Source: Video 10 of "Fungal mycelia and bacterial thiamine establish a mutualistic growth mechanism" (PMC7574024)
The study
The authors grow the filamentous fungus Aspergillus nidulans together with the motile, flagellated bacterium Bacillus subtilis, mostly on minimal agar medium. They use live imaging, mutants, RNA sequencing and mass spectrometry to ask how the two affect each other in space and in metabolism.

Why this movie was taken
It is part of the description of where bacteria are found while the fungal colony grows, here at the scale of a branching mycelium network. Single panel, overlay of two channels: B. subtilis in green (fluorescent protein; ZsGreen is the green label named in the paper) and A. nidulans hyphae in DIC (grey, unlabelled). No mutant is named for this movie; the exact strains are not stated. The caption and figure legend suggest that filming began about 17 h after the bacteria were added, but the wording is ambiguous. One frame every 10 min, 126 frames; the printed clock runs from 0 to 20 h 50 min. Scale bar 100 µm (printed in the frames).

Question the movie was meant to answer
Where are the bacteria relative to the hyphae, and does their distribution change over time as the mycelium grows and branches?

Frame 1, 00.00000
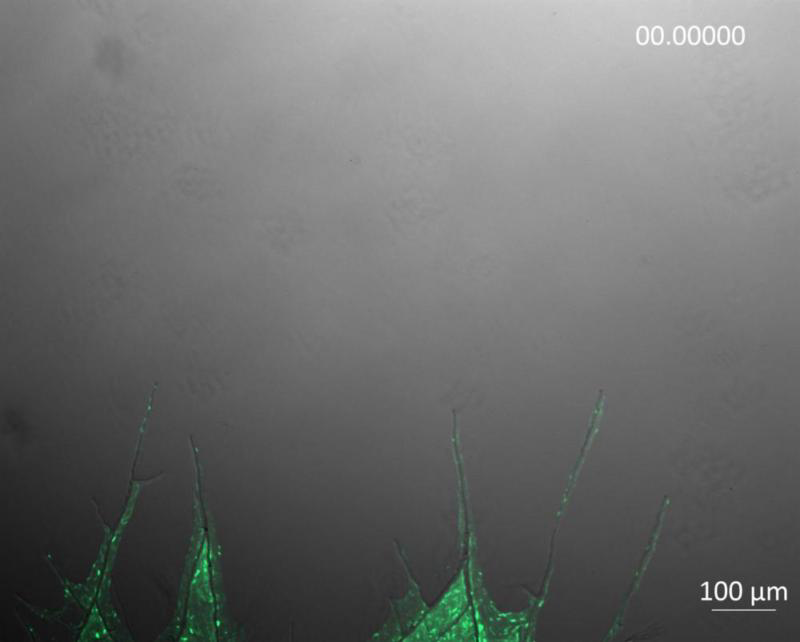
Aspergillus nidulans explores agar with hyphae that elongate only at their tips, where vesicles deliver membrane and wall material, and that branch behind the tip to build a network. Bacillus subtilis rods swim with flagella but need liquid to do so, and bare agar offers little. In other fungal-bacterial pairs, the water film along hyphae serves as a "fungal highway" for motile bacteria. This movie asks whether B. subtilis stays with the hyphae, and whether it keeps up with the tips or fills in behind them as the network grows.

At the start, five leading hyphae extend from the colony margin into uncolonised agar, some with short side branches. Bacteria already line them, their fluorescence confined to the hyphae and their immediate borders while the open agar carries none. They are densest toward the colony, filling the angles between hyphae and branches, and thin to a narrow sleeve with scattered bright clusters near the apices. Some tips and young branches are almost bare, so growth there may be slightly ahead of colonisation. The tapering, concave-edged zones probably mark liquid held by capillarity against the hyphae. A single frame cannot show whether the bacteria arrived by swimming, by dividing in place or by being carried.

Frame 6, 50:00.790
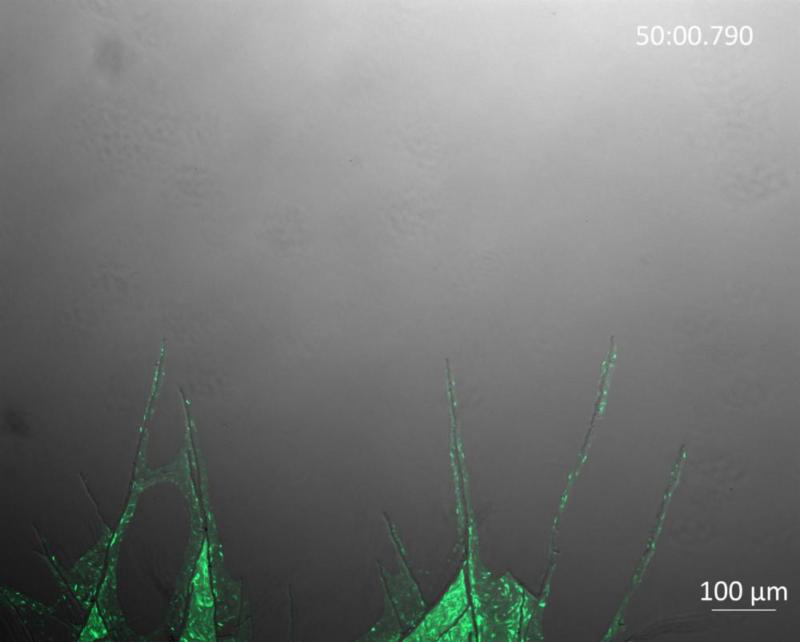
Each leading hypha extended about 70-85 µm in 50 minutes, roughly 1.5 µm per minute, and B. subtilis kept pace: fluorescent cells still lie close behind the apices, and the sleeves on the leading hyphae look better populated. The slight lag suggested earlier is therefore small on these main hyphae, although some young side branches remain nearly bare.

The most telling event is between the two hyphae nearest each other. A side branch that stayed almost free of bacteria for 30 minutes grew across the gap. Once it reached its neighbour, by 40 minutes, bacteria lined the whole bridge, and by 50 minutes the zone had widened into a concave-edged web. Filling a gap within about one frame is too fast for division alone, so the branch probably joined two liquid films, letting cells swim or be drawn across by capillary flow. The bare agar enclosed below the bridge remains empty, supporting the idea that hypha-held liquid sets where bacteria can go.

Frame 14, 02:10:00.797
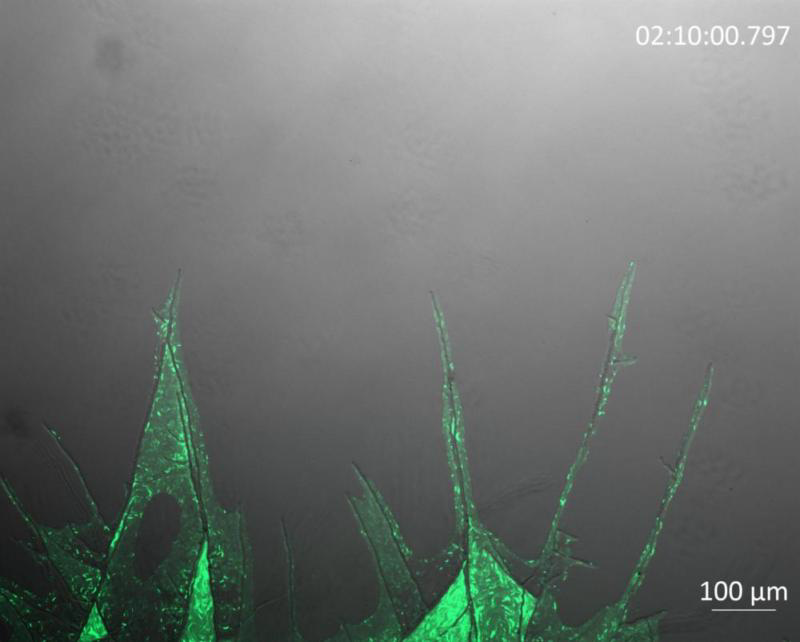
The mycelium is turning separate bacterial sleeves into shared sheets as its hyphae converge. The neighbouring hyphae joined by the earlier bridge met near their tips by about 1:20-1:30, but *B. subtilis* already formed a thin web between them at 1:10, while a gap of roughly 20 µm still separated the hyphae. Liquid can therefore probably join before the hyphae touch. The bacteria then closed the gap from above, leaving a small bare pocket at 1:20 that was filled by 1:40. The older bare patch below the bridge also shrank steadily inward while keeping a smooth, rounded edge, so its emptiness is giving way. That contour suggests an advancing liquid film carrying cells with it; bacterial surfactant might help it spread, but this movie cannot test that.

The leading hyphae advanced about 105-130 µm in 80 minutes, near their earlier pace, with bacteria still close behind the apices. Sleeves also thickened, probably through arriving cells plus division. New side branches on the outlying hyphae widen the local bacterial zone, and a thin, bacteria-lined web now reaches from the central hypha toward a nearby branch. Agar away from hyphae remains uncolonised.

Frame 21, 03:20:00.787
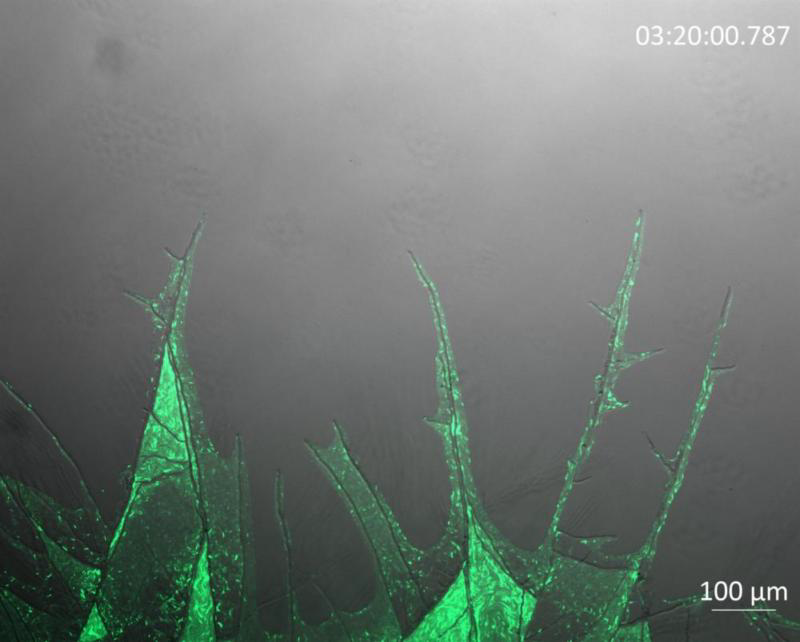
Joined liquid films now appear to set how many bacteria a space holds as well as where they can go. The older bare patch shrank to a remnant by 2:40 and was gone by 3:00, yet it became only a thin sheet with scattered bright *B. subtilis* cells. Above it, the wedge enclosed by the converged hyphae brightened progressively into a dense population. A cross-hypha roughly marks the boundary, so hyphae may partly confine cells or hold deeper liquid in narrow angles. The gradual brightening fits division plus accumulation, unlike the fast filling of gaps.

The two outlying hyphae repeated the bridging sequence: side branches linked their bases, a bare pocket was enclosed by 2:40, and it filled by 3:00. This recurrence strengthens the film-merging explanation.

Leading tips advanced about 70-125 µm in 70 minutes, with bacteria still close behind. New side branches gained cells first at their bases, while several branch tips remained nearly bare.

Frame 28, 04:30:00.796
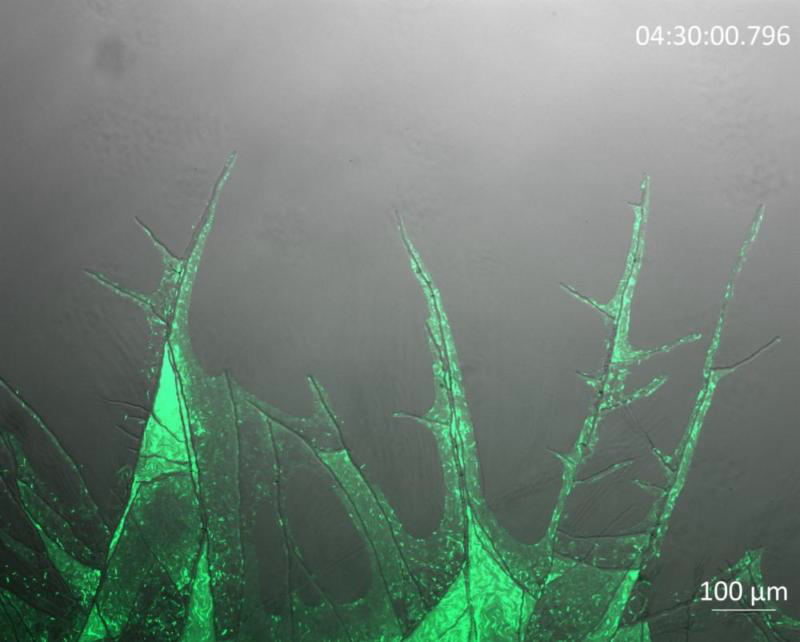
The fungus is extending its shared liquid network through a second rank of shorter hyphae behind the leaders. The left member of a central hyphal pair grew across to the lone hypha beside it. Between 3:40 and 4:00 their bacterial zones joined, and by 4:10 *B. subtilis* was scattered through the strip between the lone hypha and the left-hand sheet. By 4:30 the growing tip had also reached that sheet's outer hypha. The bare pocket enclosed below is shrinking with a rounded edge, a third case consistent with film merging.

A cross-hypha now spans the pair, with fluorescence brighter just below it by 4:30 than above. This strengthens the idea that hyphae partition cells or liquid depth. The older wedge kept brightening until individual cells blurred together, as expected from continued division and accumulation.

Leading tips advanced unevenly, about 55-135 µm in 70 minutes, with bacteria close behind. Several side branches gained cells along their length, yet one long branch on the outermost hypha stayed nearly bare, so elongation alone does not guarantee rapid colonisation.

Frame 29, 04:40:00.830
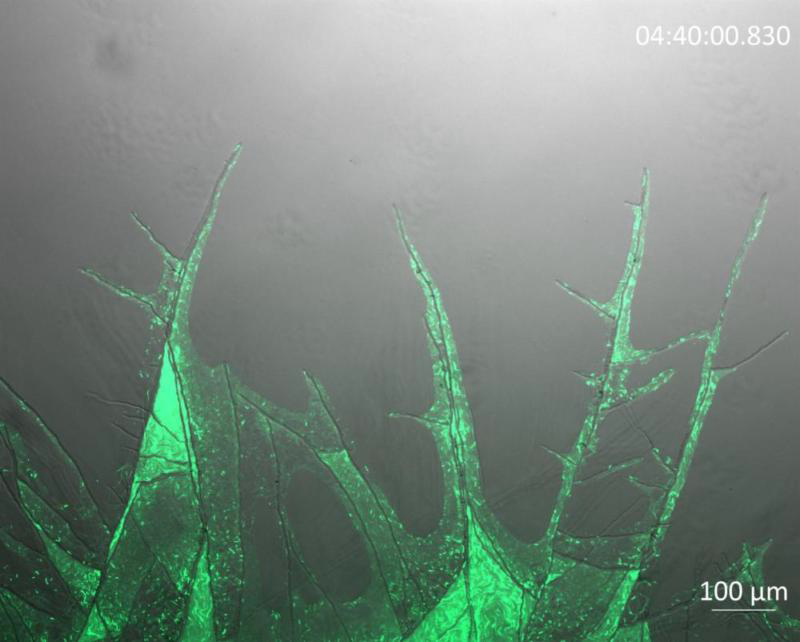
The two outlying hyphae have gained a second link, high up near their growing fronts. A side branch of the inner one covered the last short gap and now meets its neighbour. Unlike the branch that made the first bridge, it was already lined with *B. subtilis* before contact, so bacteria moved out along it without needing a connection at the far end. Joining probably gives cells a new route between the two sleeves, but the bridge is still narrow, with no concave-edged web yet. The images cannot show whether the hyphae fused or only touch.

The link encloses a long strip of agar that remains largely bare. The branch just below, still short of the neighbour, also carries many cells, while the outer hypha's long branch grew about 15 µm and stayed almost bare. Perhaps its liquid film is thinner.

Between the central hyphae, the enclosed pocket has contracted into a clearer oval, continuing the inward filling. Leading tips advanced about 10-20 µm, with bacteria close behind.

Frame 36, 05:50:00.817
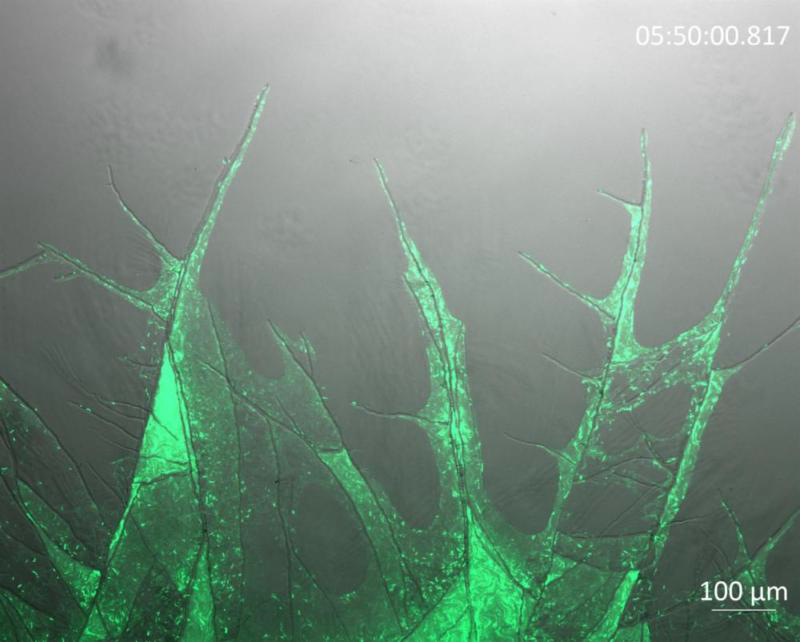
The link between the two outlying hyphae has matured from a narrow bridge into a shared liquid film. It widened by 4:50, and by 5:00 the branch just below had joined it. By 5:20 *B. subtilis* was scattered across a concave-edged sheet, which then filled in further. Lower down, crossing branches also acquired cells, but the agar between these cross-links and the sheet remains mostly bare. Films therefore seem to spread first where hyphae lie close together, with wider gaps probably harder to bridge by capillarity.

The oval pocket between the central hyphae has barely contracted in 70 minutes, so enclosure does not guarantee the quick filling seen earlier; available liquid may be limiting.

Leading tips advanced about 60-130 µm, with bacteria still close behind. On the left, a hypha growing in from outside the field met a side branch of the outer leader and carries bacteria itself, perhaps linking another population. The outermost hypha's long branch remains nearly bare.

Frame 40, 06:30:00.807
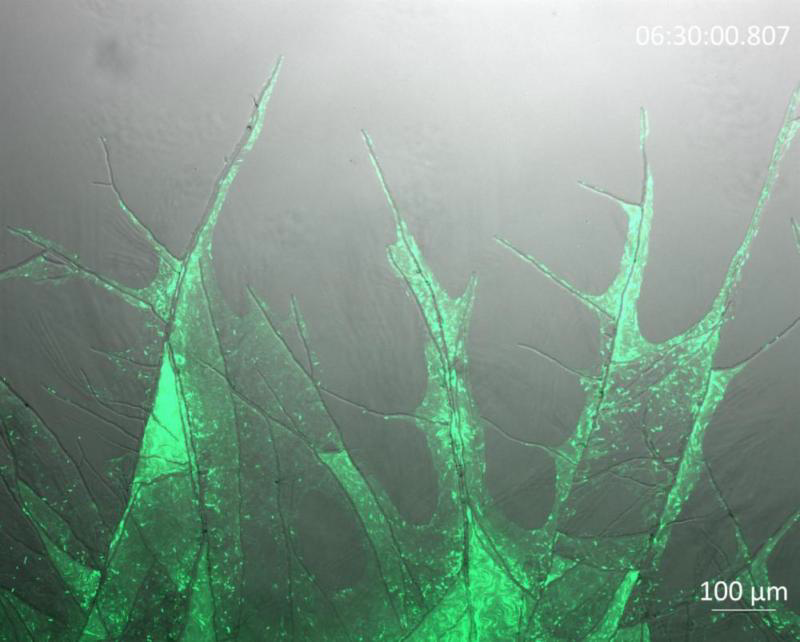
The shared film between the two outlying hyphae is now spreading back toward the colony, carrying *B. subtilis* into agar that was mostly bare at 5:50. At 6:00 a rounded bare pocket remained beside the outer hypha. It shrank by 6:10 and was largely filled by 6:20, and scattered cells now extend down to the crossing branches. The earlier wide gap was therefore a delay rather than a barrier, with the cross-branches probably giving the liquid intermediate supports. Cells are still sparse below those crossings, and their spread-out arrangement suggests movement through a thin film more than growth of local clusters.

Two nearly bare side branches have just spanned larger gaps: one from the central hypha reaches the second-rank hypha, and one from the inner outlying hypha reaches the central bacterial sleeve. Neither bridge has developed a web yet, so contact does not bring instant colonisation.

Leading tips advanced about 35-50 µm in 40 minutes, with bacteria still close behind.

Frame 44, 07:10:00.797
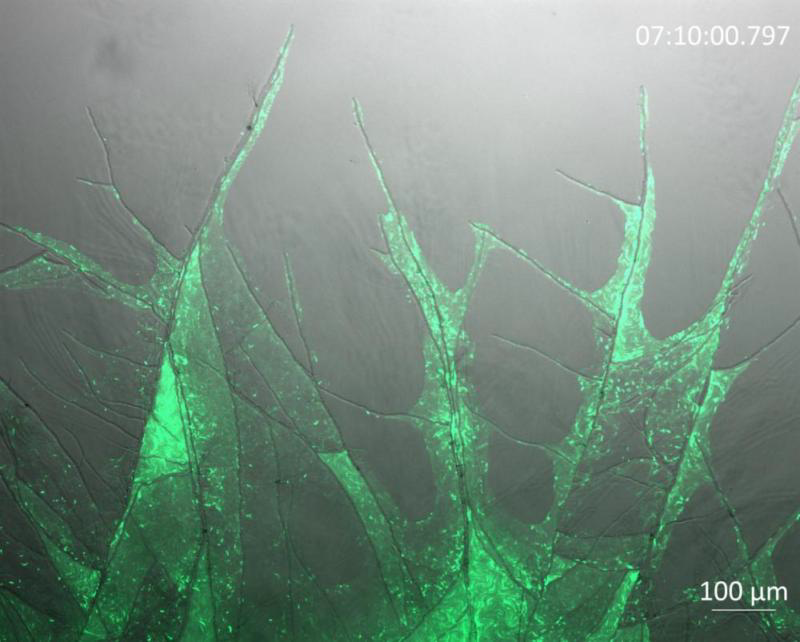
Bacteria-lined branches are now building the network's next bridges. A side branch of the inner outlying hypha met an upward-growing branch of the central hypha near their tips at about 7:00. Both already carried *B. subtilis*, and a small shared zone formed at once, enclosing a large bare pocket below. By contrast, the two nearly bare bridges spanned by 6:30 still have no web after 40 minutes. Contact therefore seems to matter most when both partners already bring liquid and cells, or when the gap is narrow.

On the left, the second-rank hypha grew up toward the leading hyphae, and its sparse bacterial sheet advanced with it into the closing angle. Cells also became denser in the narrow wedge between the leaders just beyond, probably through liquid redistribution plus accumulation.

The outlying film advanced little below its crossing branches, so its backward spread has slowed. Measurable leading tips grew about 35-50 µm, with bacteria still close behind.

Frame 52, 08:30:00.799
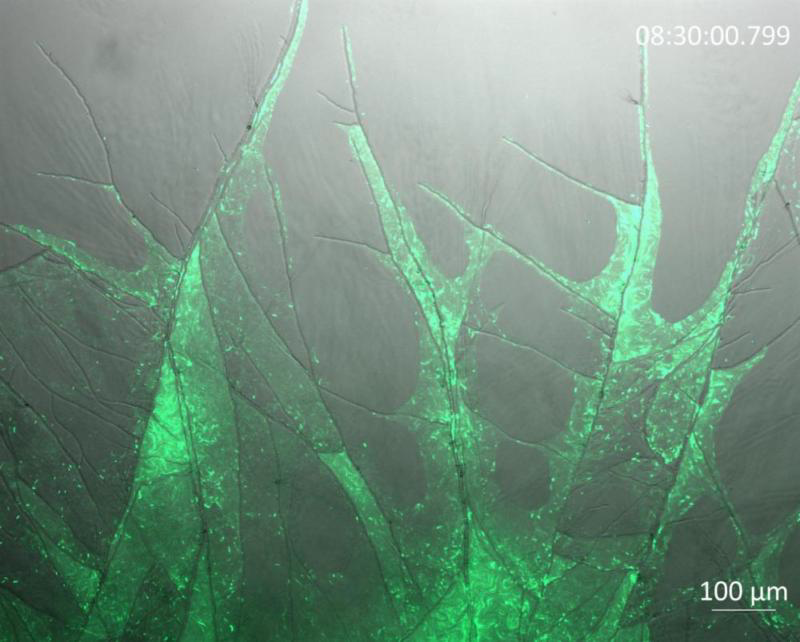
The branching network is now both carrying dense bacteria forward and thinning them where films merge. On the lone central hypha, the dense *B. subtilis* sleeve advanced about 140 µm in steps, slightly outpacing the tip (about 110 µm). Its blunt front moved from one short side branch to another nearer the apex, so branch angles probably pin the liquid's edge and hold cells there.

At the left, a bright triangular zone dispersed by about 7:50 as cells spread sparsely across the largely bare agar below. That suggests two films joined and shared their cells. The bright wedge between the leaders also dimmed somewhat, perhaps through similar redistribution, although bleaching could contribute.

The second-rank hypha reached the left leader by 8:30, and a bacterial web already fills their upper angle. A third sparsely lined branch bridged to the central sleeve, yet it and the earlier nearly bare bridges still lack broad webs. The large pocket enclosed at 7:00 also remains mostly bare, supporting a role for gap width and available liquid.

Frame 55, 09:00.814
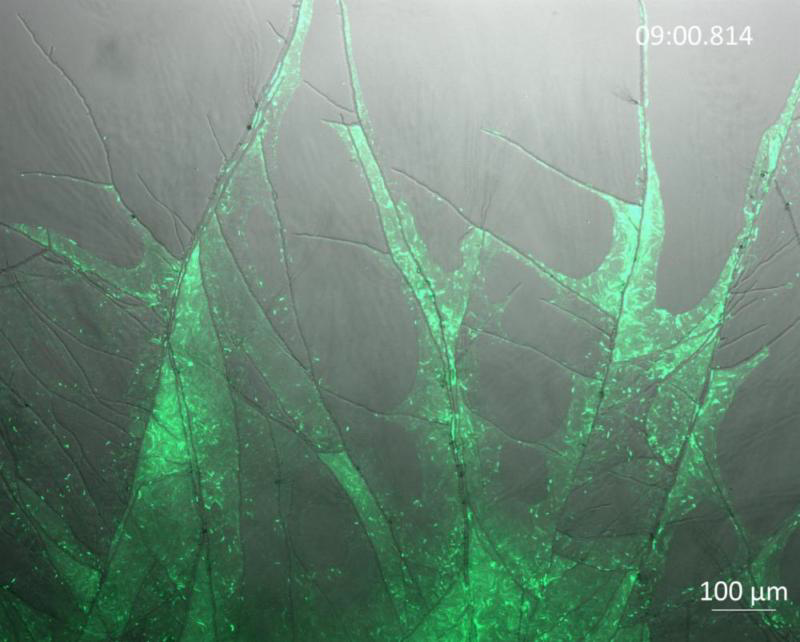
Colonisation of a branch turns out to be reversible. The upper branch of the inner outlying hypha grew about 45 µm toward the lone central hypha, with *B. subtilis* still lining its distal part at 8:40. By 8:50 those cells had pooled in a small widened patch behind the tip, leaving a sparser stretch at its rear, and by 9:00 the patch was gone and the distal branch nearly bare. Loss within about 10 minutes is too fast for cell death alone. The liquid probably broke into a small pool that drained into the web behind or the nearby central sleeve; the frames do not show which.

On the central hypha, the dense front stayed at the same short side branch, strengthening the pinning idea, yet bacteria beyond it became more numerous, so pinning does not stop a thin film from carrying cells toward the tip. The left leader's sleeve also widened near its front. Wide pockets remain mostly bare.

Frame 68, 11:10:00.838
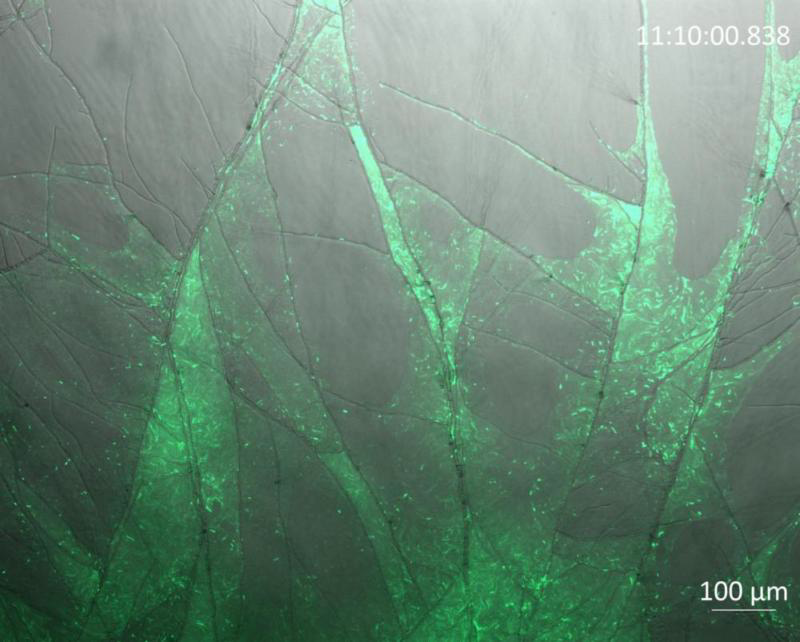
The network's central gap is now closing from both ends. The left leader and lone central hypha converge near the edge of view. Cells first crossed between them at about 9:10, strung along a side branch of the central hypha, just as the left leader's swollen sleeve thinned. By 9:20 the web enclosed a bare pocket on its tipward side, which filled over the next 20-30 minutes. The web's rear edge stayed near the side branches, another case of branches marking a film's limit, and the timing suggests that merging films shared their cells. Lower down, the branch that had lost its bacteria reached the central hypha by about 10:00. *B. subtilis* then ringed the enclosed triangle and its bare centre shrank to a remnant by 11:10. A nearly bare bridge can therefore become colonised later, especially beside a populated film, whereas wide pockets remain mostly bare.

On the outer hypha, a dense pool advanced about 90 µm by 10:00, near hyphal growth speed, leaving a sparser sleeve behind. The central hypha's blunt front stayed at its side branch for over two hours, strengthening the pinning idea. Older wedges dimmed, through redistribution, lower cell fluorescence or bleaching. The leaders' tips lie beyond view, so bacterial lag behind them can no longer be judged.

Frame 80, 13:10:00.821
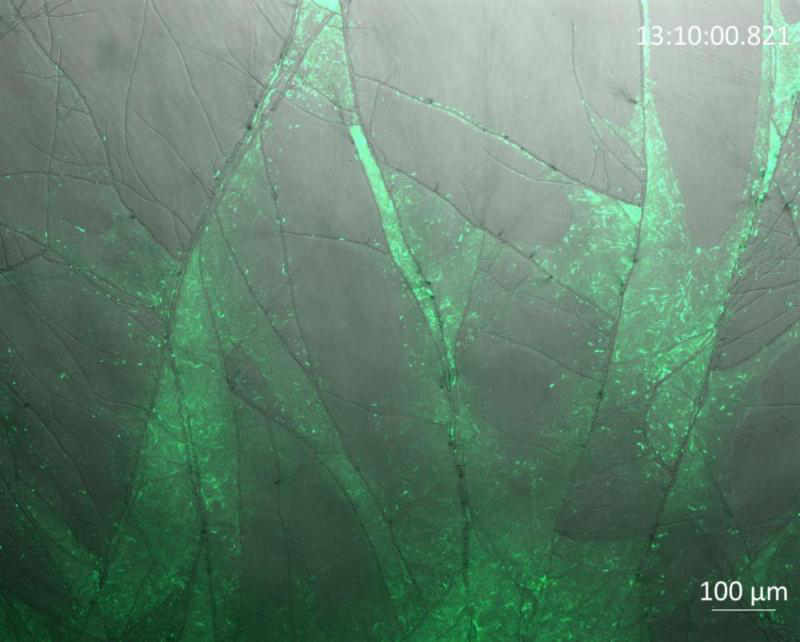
The fungus is still filling gaps with new branches, but *B. subtilis* now changes place slowly. Many cells are already staying put, most clearly near the colony: about half of the bright spots there keep their position for two hours, against roughly one in six in the younger sheet beside the large pocket. One side branch of the inner outlying hypha grew about 150 µm in two hours, while cells spread only thinly through the branches at its base. At the left, several long branches extended almost bare. Growth alone no longer brings dense colonisation, probably because little liquid remains to coat new hyphae.

The outlying film crept about 50 µm forward between its two hyphae and less far into the neighbouring large pocket, keeping concave borders but becoming sparser. That suggests the existing film and its cells spreading over a larger area. On the second-rank hypha, the sharp front of the dense sleeve faded, consistent with mixing, though bleaching could add to it.

The long upper branch reached the central hypha by about 11:50 with cells lining most of its length, yet no web formed along it, so a lined bridge need not become a sheet. The central hypha's dense front remains pinned, now for more than four hours.

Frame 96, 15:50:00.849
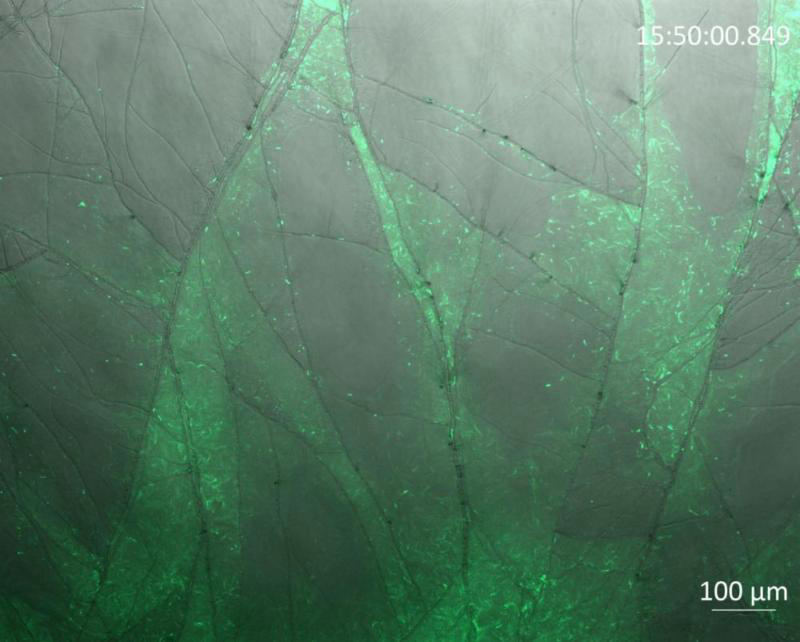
The bacterial film has become almost static, while *A. nidulans* keeps growing. A side branch from the upper bridge between the central and inner outlying hyphae extended about 85-90 µm by 14:30, about 1.1 µm per minute, slower than the leaders' first hours but still active, and it stayed almost bare. Limited liquid thus looks a better explanation than a halt in fungal growth.

The sheet in the large pocket crept only about 20-25 µm over 160 minutes, keeping its concave edge. The small web at a side branch of the inner outlying hypha faded, and the upper bridge's lining broke into scattered clusters, so *B. subtilis* is now being lost from thin, marginal films. Drainage or drying could explain this. Fluorescence above the bare agar also falls in sheets whose borders hold, by about a third in the outlying sheet, whereas the web joining the left leader and central hypha keeps its brightness. Such uneven loss suggests lower cell fluorescence or fewer cells in places, not bleaching alone. A diffuse signal is also rising over bare agar, and because its source is unknown it should not be read as colonisation.

The central hypha's front has stayed pinned for about seven hours. Blurred dark tufts on several hyphae, the first present since about 7:40, are probably branches rising out of focus, perhaps early aerial growth.

